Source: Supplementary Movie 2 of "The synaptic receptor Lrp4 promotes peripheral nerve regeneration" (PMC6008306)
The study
The authors use a laser to cut spinal motor nerves completely in living 5-day-old zebrafish larvae, film the regrowth, and test what the synaptic receptor gene lrp4 does in it. A spinal motor nerve contains about 60 axons.

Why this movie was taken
It is part of the basic description of regrowth, using sparse labelling to follow one axon among many. The larva is a wild-type sibling. All motor axons express GFP (green); a single motor neuron and its axon also express mKate (magenta, whitish where it overlaps strong green). Single panel, lateral view; the proximal nerve stump is at the top and ventral is down. The first image is labelled pre-lesion; time-lapse imaging then starts about 7 h after the cut. The printed clock is in minutes after the cut and ends at 1205 min. Scale bar 10 µm. Coloured arrowheads were added by the authors.

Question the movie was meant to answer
After the nerve is cut, when and along what paths do the single labelled axon and the other motor axons grow, relative to one another?

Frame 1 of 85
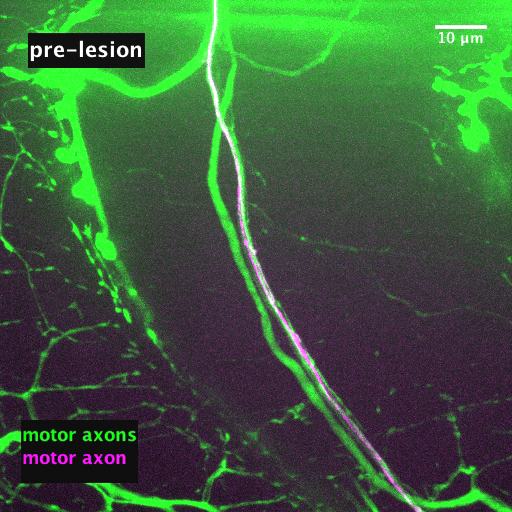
Motor neurons in the spinal cord send about 60 axons out through this segmental nerve to the trunk muscle, where they release acetylcholine to drive swimming. GFP shows the motor axons as a population, while mKate picks out one of them, so its path can be followed inside a bundle where individual axons cannot otherwise be resolved. Schwann cells and muscle fibres are also part of the system but are unlabelled here.

Before the cut, the nerve is intact: its axons run without a break from the dorsal side toward ventral muscle, gathered into two main fascicles that cross or touch dorsally, separate, and converge again ventrally. The mKate axon stays with the thinner fascicle, unbroken and without obvious swellings or fragmentation, and leaves the view ventrally, so its terminals are probably beyond the field. Elsewhere, other motor axons form fine, beaded branches, probably their arbors on muscle fibres.

In other work, cutting such a nerve leaves the distal axons to degenerate while the proximal stumps form growth cones, often guided by Schwann cells. This wild-type sibling should show the normal version: whether the axons set out together or some lead and others follow, and whether the labelled axon returns to its original path.

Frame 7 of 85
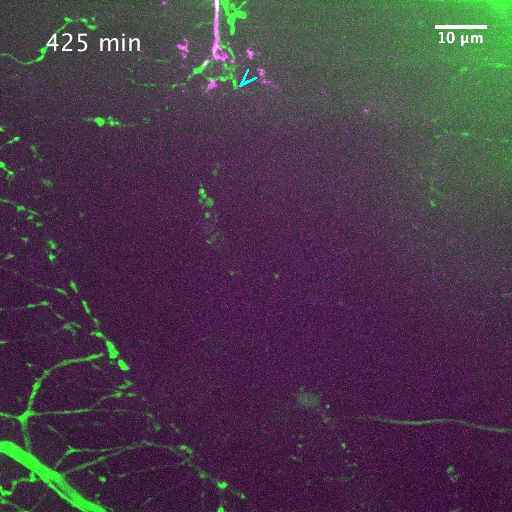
The cut nerve has lost its distal axons and is beginning to regrow. Across the roughly 7 h not filmed, both fascicles, including the distal mKate axon, have disappeared from their old ventral path, leaving a few GFP-positive beads. This fits Wallerian degeneration: in other work, severed axons break up through calcium entry and NAD+ loss, and phagocytes and Schwann cells clear the debris. Bleaching is an unlikely explanation, since neighbouring arbors remain bright.

The mKate axon's continuous shaft now ends near the stump in a small hooked tip, with separate mKate patches around it. These are probably fragments, though some could be fine sprouts. Other motor axons already extend thin, branched GFP processes several micrometres beyond that shaft, some sideways and one ventrally, where the authors' arrowhead marks its tip. These are probably growth cones exploring the injury gap, so some unlabelled-by-mKate axons appear to lead, but one time point cannot yet show growth.

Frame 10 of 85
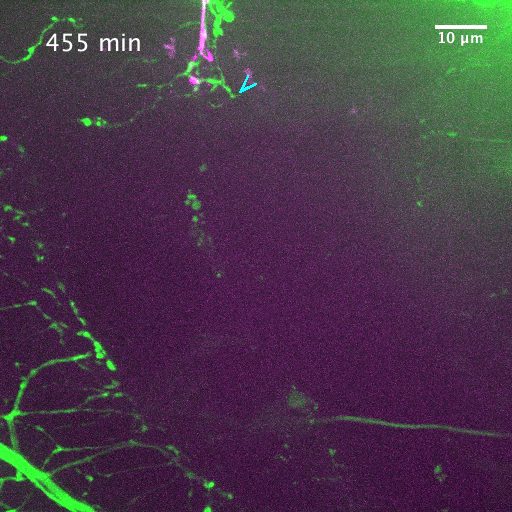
The unlabelled-by-mKate axons are now advancing while the mKate axon stays near the stump. Allowing for a slow drift of the whole larva, the arrowed GFP-positive tip has moved roughly 2–3 µm ventrally and to the side in 30 min, drawing out a slender process. On the opposite side, another branch has pulled back a few micrometres and thickened, and a fine process reaching toward a bright beaded segment has become clearer. This mixture of extension and retraction is what exploring growth cones do, probably by assembling actin and microtubules where contact is favourable and withdrawing elsewhere; the clearer process could partly be a change in focus.

The mKate shaft's hook has become a short fork, so its tip is remodelling without clear net growth. Most separate mKate patches stay in place and dim, which supports their being fragments under clearance. The old ventral path still holds only GFP-positive beads, and no axon has re-entered it.

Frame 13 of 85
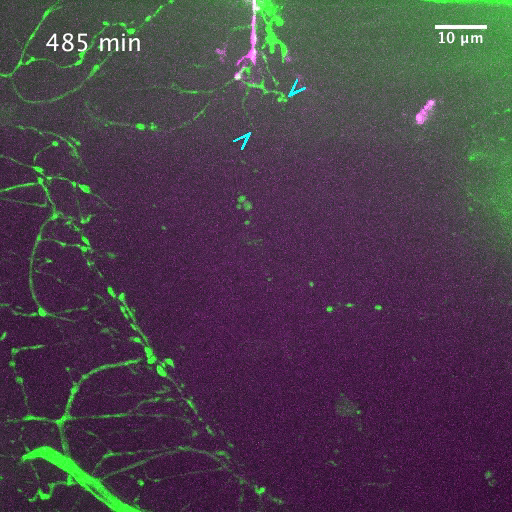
A second GFP-positive branch without mKate has now set out ventrally, toward the old nerve path. It leaves the base of the process that runs sideways, so the two are probably sister branches of one axon, though overlapping axons cannot be excluded. The fine branch emerges at 465 min, lengthens by about 5 µm in the next 10 min, then gains little, ending about 6 µm short of the nearest bead. Such a burst and pause is typical of growth cones, probably alternating between microtubule-driven advance and local sampling. Its alignment with the beads suggests that unlabelled Schwann cells or matrix left along the path guide it, though chance is possible.

The arrowed sideways branch has stalled, with a more beaded tip. The mKate shaft still remodels its short fork without net advance, so growth without mKate leads on both headings.

The neighbouring arbors that appear abruptly at 485 min reflect a shift in field and focus, not growth. The isolated mKate-channel body far from the nerve is unconnected to the axon, possibly a passing or autofluorescent cell.

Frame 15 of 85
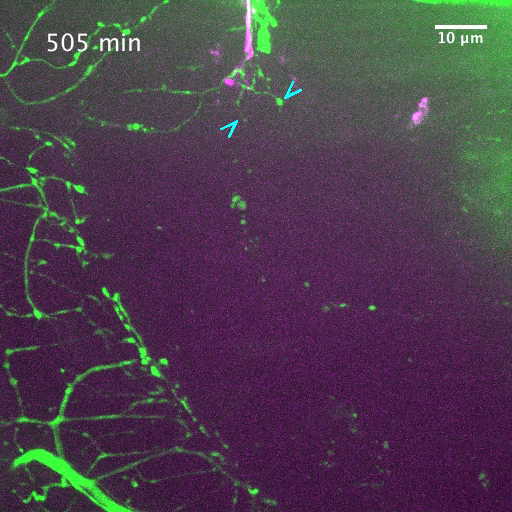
The exploring branches are sampling the gap rather than crossing it. After allowing for drift, the ventrally directed branch without mKate has lost about 3 µm of visible length in 20 min, about half its previous gain. This fits a growth cone withdrawing, probably because its adhesions were too weak to stabilise its microtubules, although a slight focus change could hide a faint tip. The sideways branch holds its position, its beaded tip now gathered into one bulb, as if paused.

The mKate axon is reorganising most. Its shaft has lost its fork, and an mKate-rich bulb stands out about 6 µm beyond it, beside GFP-positive processes. Broken mKate-positive pieces lie between shaft and bulb, so the bulb is probably a swollen growth cone on a thin neck, but it could be a detached fragment, and its continuity with the shaft is unproven.

Next to it, the GFP-rich stump has drawn its lobes into a blunt club, consistent with remodelling of other axon ends. The old ventral path still contains only beads.

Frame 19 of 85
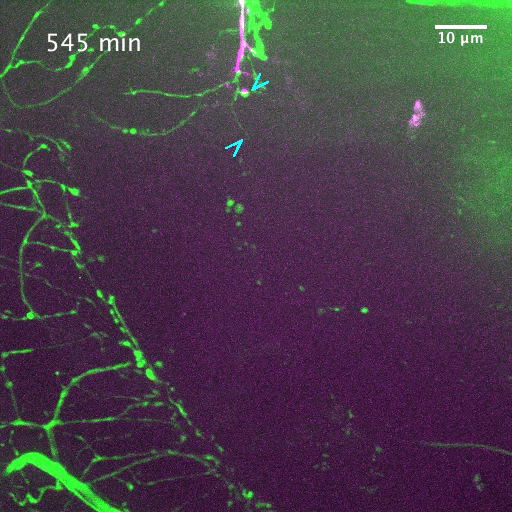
The regrowing motor axons are redistributing their effort near the stump: one sideways branch is dropped while its ventral sister extends. The arrowed sideways branch holds until 535 min, then loses about 6 µm within 10 min, leaving a bright bulb near the stump. Such a sudden collapse probably reflects lost adhesion and actomyosin contraction, though a focus change could contribute. Meanwhile, the ventrally directed branch without mKate regains its lost length and reaches about 2 µm beyond its earlier limit at 535 min, as a thin process aimed at the beads. Renewed growth on this heading strengthens the case for guidance cues along the old path, although no axon has yet reached the beads. The forked processes on the opposite side of the stump persist, so sideways growth as a whole continues.

The mKate shaft has advanced about 2 µm after drift correction, its first clear net growth, but still trails the ventral leader. The separate mKate bulb appears first on one side of the shaft and then on the other, now overlapping the GFP-positive bulb. My earlier reading of it as a growth cone is therefore doubtful; mobile debris, perhaps carried by a phagocyte, is at least as plausible.

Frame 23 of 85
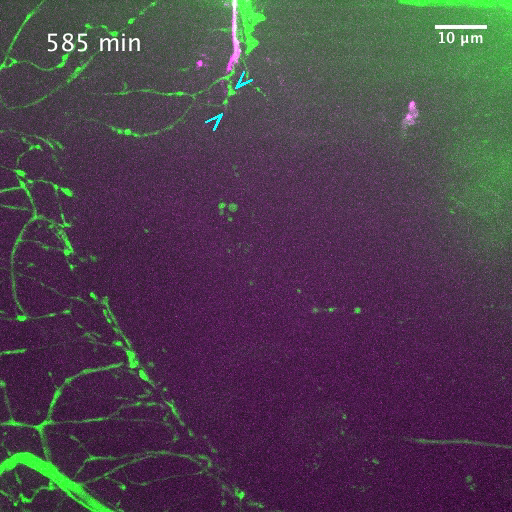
The leading ventral growth is being pruned back toward its base, so regrowth is still in an exploratory phase. After drift correction, the ventrally directed process loses about 5 µm, slowly until 575 min and fastest in the last 10 min. Its remnant is shorter and beaded, as if withdrawing cytoplasm is piling up in a retracting axon; focus alone would not readily explain this. Any guidance along the old path is evidently not yet enough to stabilise it.

The bulb left by the sideways process is drawn into this same shaft, which supports the two being sister branches of one neuron testing two headings. Meanwhile, a fine process without mKate extends from near the GFP-rich stump by 555 min and persists, reaching toward the side just abandoned. In other wild-type larvae cut the same way, growth cones also extend and retract repeatedly while probing the gap (PMC6396928).

The mKate axon makes no clear net advance. A compact mKate body now lies several micrometres from it, changing position between time points, which favours mobile debris, probably inside a phagocyte, over a growth cone.

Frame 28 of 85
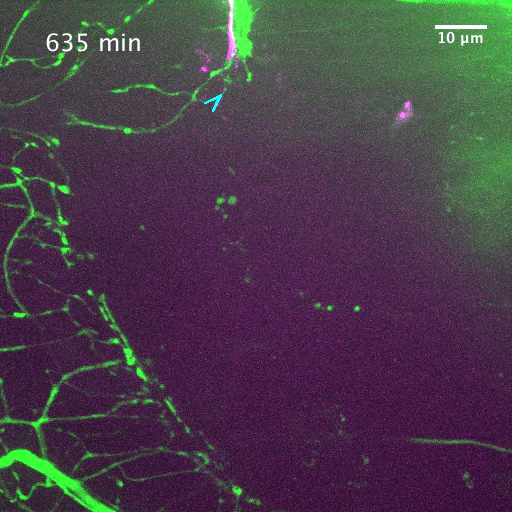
Motor axons without mKate are consolidating a lateral detour, while a faint mKate strand appears on the ventral heading. A forked process leaving the stump sideways thickens along its trunk, and its more ventral arm brightens toward a splayed, growth-cone-like tip, mostly after 605 min. The axon is probably adding cytoplasm and microtubules to a stabilised branch, though focus may exaggerate the gain.

The ventral GFP process becomes thin and faint by 635 min, and the fine process beside the GFP-rich stump loses about 3 µm and ends in a bulb, consistent with further retraction.

The thick mKate shaft makes no net advance. From about 595 min, however, a broken, faint mKate strand lies along the ventral GFP process, and from 605 to 625 min it ends in an mKate-rich spot at that process's tip, roughly 7–9 µm beyond the shaft. By 635 min the spot lies about 3 µm further ventral. Unlike the separate mKate body, which keeps shifting and changing shape, this spot stays with the process. The labelled axon has therefore probably sent a thin branch along the route first tried by GFP-only growth, though trapped debris remains possible. A brief mKate streak beside the shaft at 625 min has largely gone by 635 min. No axon has reached the beads.

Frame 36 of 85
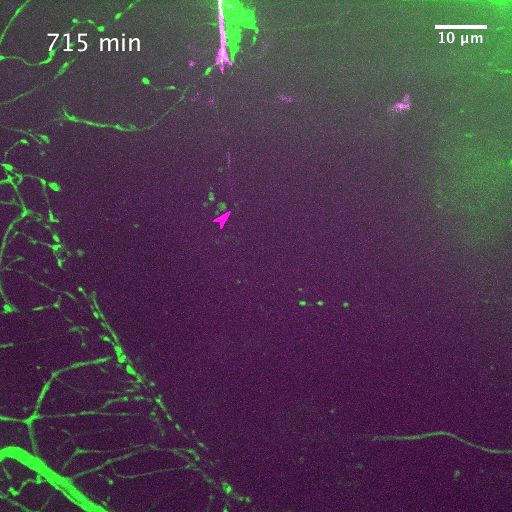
The mKate axon switches from waiting to active exploration and is the first seen to regrow along the old ventral path. Its thick shaft swells at 665–675 min, then throws out a bent sideways process several micrometres long at 685 min, which shortens through 705 min and is mostly withdrawn by 715 min. By 705 min a thin mKate thread lies close to the GFP-positive beads, and the tip the authors mark there advances about 6 µm in the next 10 min, unlike drifting debris.

The labelled axon probably got there by the ventral heading tested earlier. The mKate spot left where the ventral GFP process had ended stays in place from 645 to 715 min, and at 685–705 min a faint mKate strand links it to the shaft. The stretch between spot and thread is still unseen, and since crossing some 20 µm in 20 min would be fast, the thread may have grown unseen earlier. This route strengthens the case for guidance, probably by unlabelled Schwann cells.

The ventral GFP process thins to a faint line on the same course. In the lateral detour, one arm retracts about 8 µm into a bulb while its sister holds its splayed tip, as if only the latter is being stabilised.

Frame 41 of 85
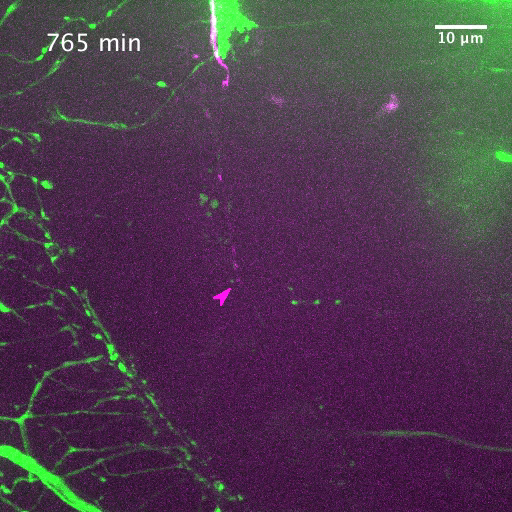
The mKate axon is now pioneering the old ventral path, outpacing every visible motor axon without mKate. After drift correction its tip advances about 15 µm in 50 min, gaining roughly 8 µm by 745 min, pausing, then gaining about 9 µm in the last 10 min. The tip is already level with the main cluster of GFP-positive beads at 715 min and leaves it behind by 735 min, so the late burst comes beyond it. The burst probably reflects microtubules filling in behind a growth cone on a favourable substrate such as Schwann cells.

From 735 min the beaded mKate thread can be followed back to the mKate spot about 7 µm from the thick shaft, where the early ventral process had ended. That makes continuity with the stump likely, and suggests that the pioneer grew out from a branch already parked in the gap.

The visible shaft still explores: its splayed sprouts at 725–735 min are withdrawn by 745 min, then a hooked, bulb-tipped sprout about 5 µm long appears at 765 min. One neuron can thus apparently extend a leading branch while testing others.

In the lateral detour, one arm shortens further and loses its visible link to the trunk, while its sister holds its splayed tip. The neighbouring uncut arbors barely change, so this remodelling is specific to the injured nerve.

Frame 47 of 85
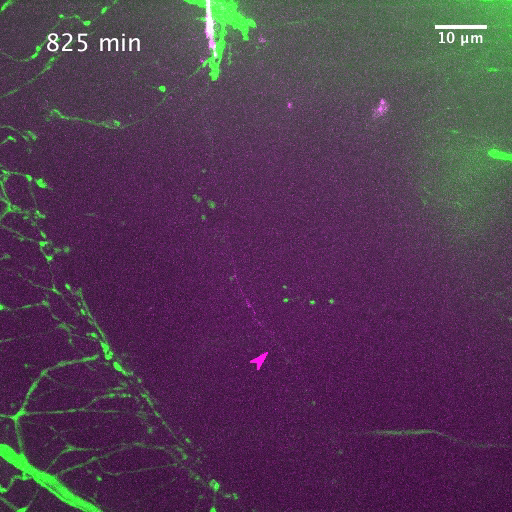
The mKate axon keeps extending its lead through the injured territory, while the first substantial ventral growth from other motor axons begins only at the stump. After drift correction its tip gains about 15 µm in 60 min: roughly 7 µm by 785 min, then a slowdown with almost no gain at 805–815 min, and renewed advance by 825 min. It bends obliquely away from the uncut neighbouring arbors just as the intact nerve did. Lined up on the stump, it runs between the former courses of the two fascicles, about 3–5 µm from the labelled axon's own old line, so it returns to the nerve's corridor rather than to its exact track. A substrate such as Schwann cells along that corridor would explain this.

From 785 min a faint GFP-positive line, with weak mKate, joins the stump to the dorsal part of the thread. It is probably the pioneer's own proximal shaft, though a second thin axon on the same course could add to it.

The hooked mKate sprout near the stump forks at 775 min, then shortens against the stump, consistent with one branch being stabilised while a competing one is withdrawn. A thick GFP-rich, mKate-poor process emerges beside it from 785 min and reaches about 4 µm beyond the visible mKate shaft by 825 min, still tens of micrometres behind the pioneer. The lateral detour merely holds its tip.

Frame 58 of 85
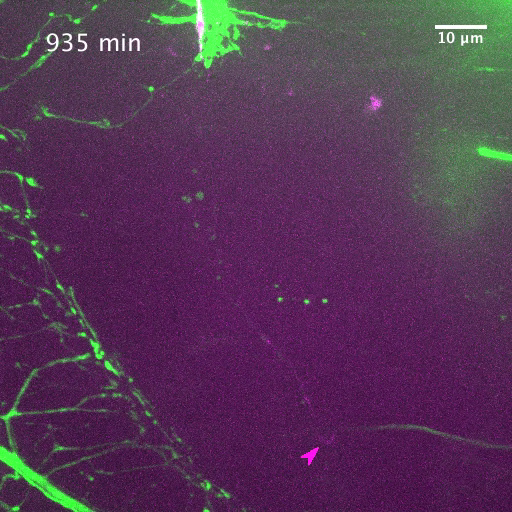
The mKate axon keeps pioneering alone at the front. Corrected for drift, its tip gains about 22 µm in 110 min, slightly slower than before and in bursts: about 5 µm by 845 min, a small drawback made good by 865 min, a few micrometres more by 875 min, then no gain until 905 min. It then makes its fastest run, about 13 µm in the last 30 min. The pauses probably reflect local sampling rather than failing growth. By 935 min the tip is slightly splayed, growth-cone-like, and lies a few micrometres from another GFP-positive process, though contact is not visible. The older thread fades behind it; bleaching or focus could explain this, since the leading end still advances.

Other motor axons make only brief attempts to follow. The thick GFP-rich process shortens by 2–3 µm. A thin GFP-positive process on the pioneer's course reaches about 8 µm beyond it at 855–885 min, with a bulbous end at 865 min, and shrinks back by 915 min. This looks like a would-be follower withdrawing, although it could be part of the pioneer's own shaft fading. Short ventral sprouts at 925 min are gone by 935 min. Meanwhile, the stump sends processes sideways in both directions after about 895 min; one reaches far out at 905–915 min but appears about 10 µm shorter by 935 min. The old lateral detour holds its tip.

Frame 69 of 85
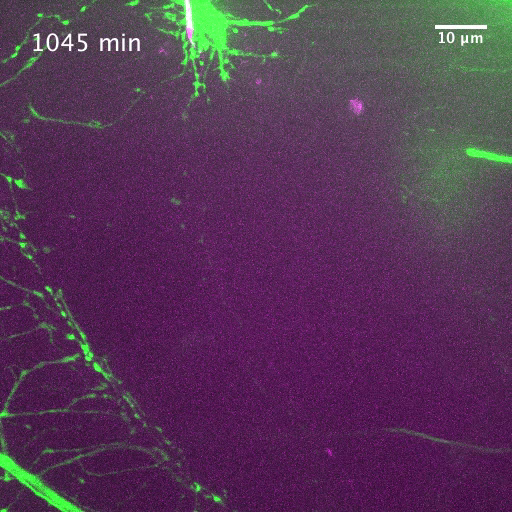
The other motor axons now start down the old ventral route, hours after the mKate pioneer. The GFP-rich stump, a blunt club at 935 min, sends out several thin processes by 965–975 min. They bend and swap positions until 985 min, then become thick, beaded branches. By 1045 min the longest bears a bulb about 5 µm beyond the club, with a fainter tip several micrometres further, heading ventrally toward the GFP-positive beads. This gain builds up over successive time points, so it looks more durable than the earlier sprouts. The axons probably respond to the pioneer, to Schwann cells, or to both; the frames cannot separate these.

The mKate tip gains about 10 µm by 955 min and about 2 µm more by 965 min, where the authors last mark it, and then probably leaves the view ventrally. The mKate spot left near its 935 min position barely moves, suggesting a varicosity on the faint shaft, or a fragment.

Some axons still grow sideways, including a new bulb-tipped branch late on, so targeting remains mixed.

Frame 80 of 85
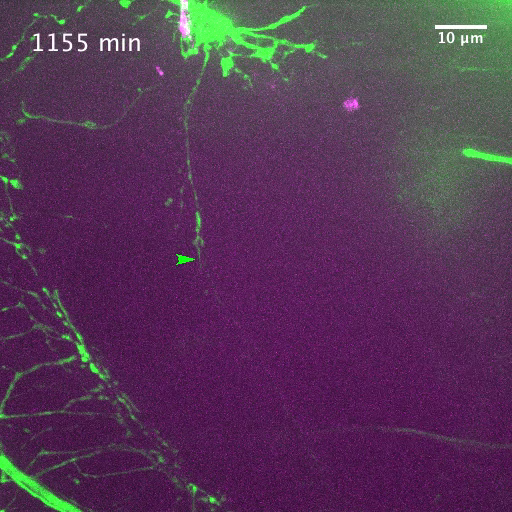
A motor axon without mKate is now committing to the old ventral route, nearly seven hours after the mKate pioneer. It grows from the faint-tipped branch seen at 1045 min, pauses near its bend from 1065 to 1095 min, then advances about 23 µm in 40 min before slowing to roughly 4 µm in the last 20 min. It stays slender and continuous, with a thicker, slightly splayed distal end, probably because stable microtubules support the shaft while the growth cone still samples ahead.

Its heading is informative. Beyond its bend the tip follows a faint thread already ahead of it, on the pioneer's oblique course, and passes a few micrometres beside the GFP-positive beads rather than through them. Once past the bend, it keeps within about 1 µm of the pioneer's track, close enough for the two axons to touch, but both could share a Schwann-cell substrate. In another larva with a dynein mutation, lagging axons could also regrow along axons that had gone before (PMC6396928).

Most other axons still do not follow. The short ventral branches largely withdraw, a long sideways process visible at 1065–1085 min is gone by 1105 min, and swollen, lobed tips now crowd the sideways side of the stump.

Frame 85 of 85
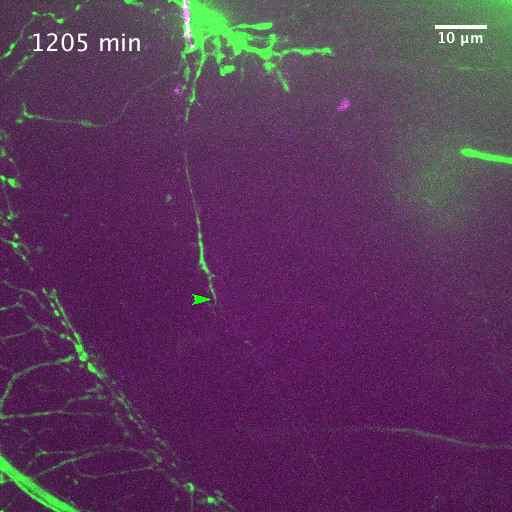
The follower motor axon is still retracing the pioneer's oblique course, in bursts. Its tip barely moves until 1165 min, gains about 7 µm by 1175 min, partly drops back, then recovers and holds. Its net gain is about 8 µm in 50 min, and it bends onto the line of the faint thread seen ahead earlier. Behind the tip, the pale, looped front fills in, and a side sprout present at 1195 min is gone by 1205 min. This looks like consolidation, probably as microtubules and cytoplasm enter the new segment and actin-based sprouts withdraw.

Near the stump, further GFP-positive processes thicken beside the follower's base, perhaps more axons joining this corridor. The faint stretch just below could reflect focus or thinning.

Sideways exploration persists: one process shortens about 6–7 µm and thickens while another lengthens slightly. By 1205 min, regrowth is therefore staggered: one mKate pioneer leads, one motor axon follows hours later along a similar route, and most remain near the stump. Whether the follower uses the pioneer itself or shared Schwann cells remains unresolved.

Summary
Cut motor axons regrow from the stump by extending growth cones and keeping only some branches. By 425 min the distal axons, including the mKate axon, had disappeared from the old path, consistent with Wallerian degeneration. From 425 to about 595 min, thin processes without mKate probed sideways and ventrally, and most withdrew while the thick mKate shaft barely advanced. From about 605 min an mKate spot sat at the tip of the fading ventral process. By 705 min an mKate thread lay further along the ventral route, and from 735 min it could be followed back to that spot. The tip advanced about 70 µm by 965 min, roughly 16 µm per hour with pauses, then probably left the view.

Other axons stayed near the stump. A GFP-rich process from 785 min and a thin one at 855–885 min did not last. After about 965 min several extended again, and one without mKate, after a pause, advanced about 35 µm between 1095 and 1205 min along the pioneer's course. By the end, one axon had led, one had followed, and many ends remained crowded or misdirected. Guidance by Schwann cells is likely but was not seen here; in another wild-type larva of the study (Supplementary Movie 4), labelled Schwann cell membranes line the old path across the gap.

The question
The movie answers it for this nerve. Axons without mKate sprout first but fail (frames 7–28), the mKate axon pioneers the ventral route (frames 36–61), and another follows nearly seven hours later (frames 69–85). The pioneer runs within the old nerve's corridor, between the former lines of the two fascicles and about 3–5 µm from its own old line. Beyond its first bend the follower stays within about 1 µm of the pioneer's track. Other axons go sideways.

Three limits remain. The pioneer's link to the stump is faint and pieced together from different times: an mKate strand at 685–705 min and a faint GFP line at 785–845 min. Overlap at this resolution does not prove contact. The pioneer is very faint in GFP, so thin axons carrying only GFP could have been missed. One nerve cannot show whether this timing is typical; in the study's other wild-type movie (Supplementary Movie 1), a follower is marked on the pioneer's track only about two hours behind it.

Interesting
1. The route tried early by a GFP-only process is the one the mKate axon then took. The early process may have marked or prepared that heading, or both may have read the same Schwann-cell cue, which became usable only around 650–700 min. The shared position is fairly certain; the cause is not. Imaging labelled Schwann cells alongside many single-labelled neurons would help separate these.

2. The follower covered the same stretch at a pace similar to the pioneer's (about 80 against 70 min). The pioneer may therefore supply direction more than speed, or both may simply use the same substrate. Confidence is low, with one axon each. Ablating the pioneer after it crosses would test whether followers still find the route.

3. One sideways branch held its splayed tip from about 635 to 1205 min while its sister arm retracted. It may have found stabilising contacts on muscle, or could include a branch spared by the cut. Its persistence is clear; its origin is not. Postsynaptic receptor labelling and photoconversion before the cut would distinguish these.

